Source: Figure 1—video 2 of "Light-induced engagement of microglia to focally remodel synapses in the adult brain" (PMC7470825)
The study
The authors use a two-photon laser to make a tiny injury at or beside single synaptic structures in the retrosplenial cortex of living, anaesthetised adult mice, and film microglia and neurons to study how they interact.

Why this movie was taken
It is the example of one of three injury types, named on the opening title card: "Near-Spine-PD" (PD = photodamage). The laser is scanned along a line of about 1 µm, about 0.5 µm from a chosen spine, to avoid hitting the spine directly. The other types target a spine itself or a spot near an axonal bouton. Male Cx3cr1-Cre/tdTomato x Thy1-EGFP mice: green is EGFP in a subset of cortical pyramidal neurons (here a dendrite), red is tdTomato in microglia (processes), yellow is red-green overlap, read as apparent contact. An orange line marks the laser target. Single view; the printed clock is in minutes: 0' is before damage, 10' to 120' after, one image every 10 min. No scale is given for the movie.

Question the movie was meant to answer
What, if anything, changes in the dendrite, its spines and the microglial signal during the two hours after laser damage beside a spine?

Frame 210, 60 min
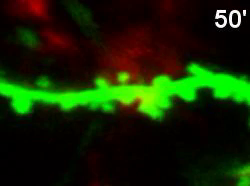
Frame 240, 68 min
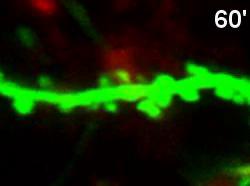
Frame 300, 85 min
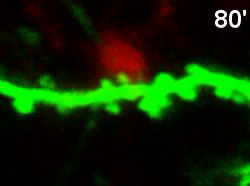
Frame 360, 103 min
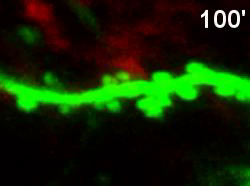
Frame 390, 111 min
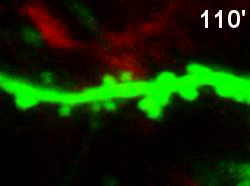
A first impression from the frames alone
Microglia regather as one compact bulb after the first wave has dispersed. Seen: the tdTomato mass peaks at 40', falls to a diffuse patch by 60' to 70', becomes a bright, sharply bounded bulb wider than the shaft at 80', loosens at 90' and is a small wedge at 100'. The second gathering differs in form from the broad first mass. Inference: a swollen process ending, a phagocytic structure or tightly packed branches responding to a second cue could produce it. Laser responses are usually described as one convergence, so delayed re-engagement deserves a count. Movement of a thick process into the plane could mimic it.

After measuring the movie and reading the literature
Microglia briefly bunch up again at laser wound
In one of five filmed laser injuries with microglia, the fading cloud of immune-cell branches at the wound was briefly replaced, at about 80 to 90 minutes, by a brighter, smooth-edged lump about 3 micrometres across, for a reason the movie cannot show.

The tests that would settle the cause cannot be run here: there is no z-stack, no image between the 10-min steps, and no marker of signalling or phagocytosis. A late bulb appears in 1 of 5 lesions with microglia; the other four do not double again.

When a laser wounds a spot beside a spine, microglia send processes to it within minutes. Here that response swells to a broad, ragged mass at 30-40', then shrinks. The claim is that it then gathers again as one bulb.

The bulb is in the pixels. Red within 20 px of the target doubles from 70' to 80' (61 to 121), stays high at 90' and is 74 at 100'. The half-maximum region doubles in area and its outline smooths (solidity 0.81 to 0.97), about 47 x 34 px against a shaft of 14-19 px, or 3.4 x 2.5 µm by the bar in Figure 1D1 (inferred). The bulb-to-surround ratio rises from 1.94 to 3.15 while whole-frame red is flat and green focus markers are steady, so display gain or a focus jump does not explain the rise.

Several measurements narrow the description. A core stayed in place through 60' and 70' with red about 16 times baseline, so the first mass had not dispersed. Total red returns to only about 70% of its first peak, and the edge is no steeper for its brightness. Between 90' and 100' the focus markers do change, so the bulb's disappearance may be partly optical. Compaction and partial refilling of a lingering contact is the safer wording.

The cause is untested. Local remodelling, with swelling or arrival of one ending, is my preferred account (about 45%). Microglial material moving in depth is nearly as good (about 35%), since the original stacks had 5-10 slices at 1 µm. A phagocytic swelling is possible, but no hollow or green inclusion is visible. Nothing supports a second cue.

In the other four movies, later rises within 20 px are 27% or less. The other near-spine lesion ends as a small compact blob, but without a second rise. The depleted-microglia movie has no red response. The paper does not mention the bulb; Figure 1D1 omits 80' and 90', and the mean contact curve has one broad peak, though variable timing, or a bulb beside the shaft, could go unseen in it.

Bulbous endings at lesions (PMC4424843) and early repulsion followed by attraction (PMC6513965) are known. Only the late timing is left as new, in one lesion. Counting second peaks by summed volume in the authors' 35 near-spine recordings would decide whether it recurs.

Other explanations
1. Microglial material already nearby moves in depth into the displayed plane or brightest part of the stack (about 35%). For: original stacks were only 5-10 slices at 1 µm; the passages read do not say whether the movie is a slice or a projection; focus markers shift from 90' to 100'. Against: those markers barely change from 70' to 80', so the tissue and focus did not move at the bulb's appearance, though microglia could have.
2. Phagocytic swelling around debris (about 10%). For: rounded form; bulbous protrusions with phagocytic cups in zebrafish (PMC4553390). Against: filled, no hollow centre and no green inclusion visible, while hollow rings do appear in other movies.
3. A second wave driven by a second cue (about 5%). For: timing only. Against: persistent core, single-peaked mean contact curve, 0 of 4 other movies.
4. Display scaling, whole-field focus drift or duplicated frames as the cause of the 80' rise (about 5%). Against: ratio, steady markers from 70' to 80', and distinct images.

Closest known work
Nearest opened: PMC6513965 (passages), two-photon photodamage in mouse cortex including retrosplenial. Same: processes converge in a ring, and some sites have a 'biphasic' response. Differs: its phases are immediate repulsion and then attraction, not a re-gathering near 80 min.
PMC7470825 (source, opened): same lesion; an averaged single rise and fall.
PMC4424843 (passages): processes near a laser lesion thicken their bulbous endings and spread to it. Same: swollen endings. Differs: 20-min sessions.
PMC4553390 (passages): zebrafish microglia engulf ablated neurons with bulbous, cup-tipped protrusions, stay rounded up to 2 h, then branch again. Same: rounding then branching. Differs: whole cell, species, killed neuron.
PMC5964317 (abstract only): trogocytosis and spine head filopodia in culture. PMC13476746 (abstract only): lesions imaged every 4 h.
What is left as new: only the late timing (80-90') of a bulb on a residual core, in 1 of 5 lesions. I found no report of it in a limited set of 9 title-and-abstract searches.

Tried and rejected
Global red gain as the cause: rejected by the bulb-to-ring ratio and flat whole-frame red. Whole-field focus drift: not supported for the rise at 80', but not excluded for the fade at 100'. Repeated or spliced images: rejected. A general second peak: 0 of 4 other movies. Steeper edge at 80': not found once divided by brightness. The first automatic PD-line detection in video 1 locked on a red-green object and was redone. Link to late spine turnover in Figure 1D2: not testable from one movie.

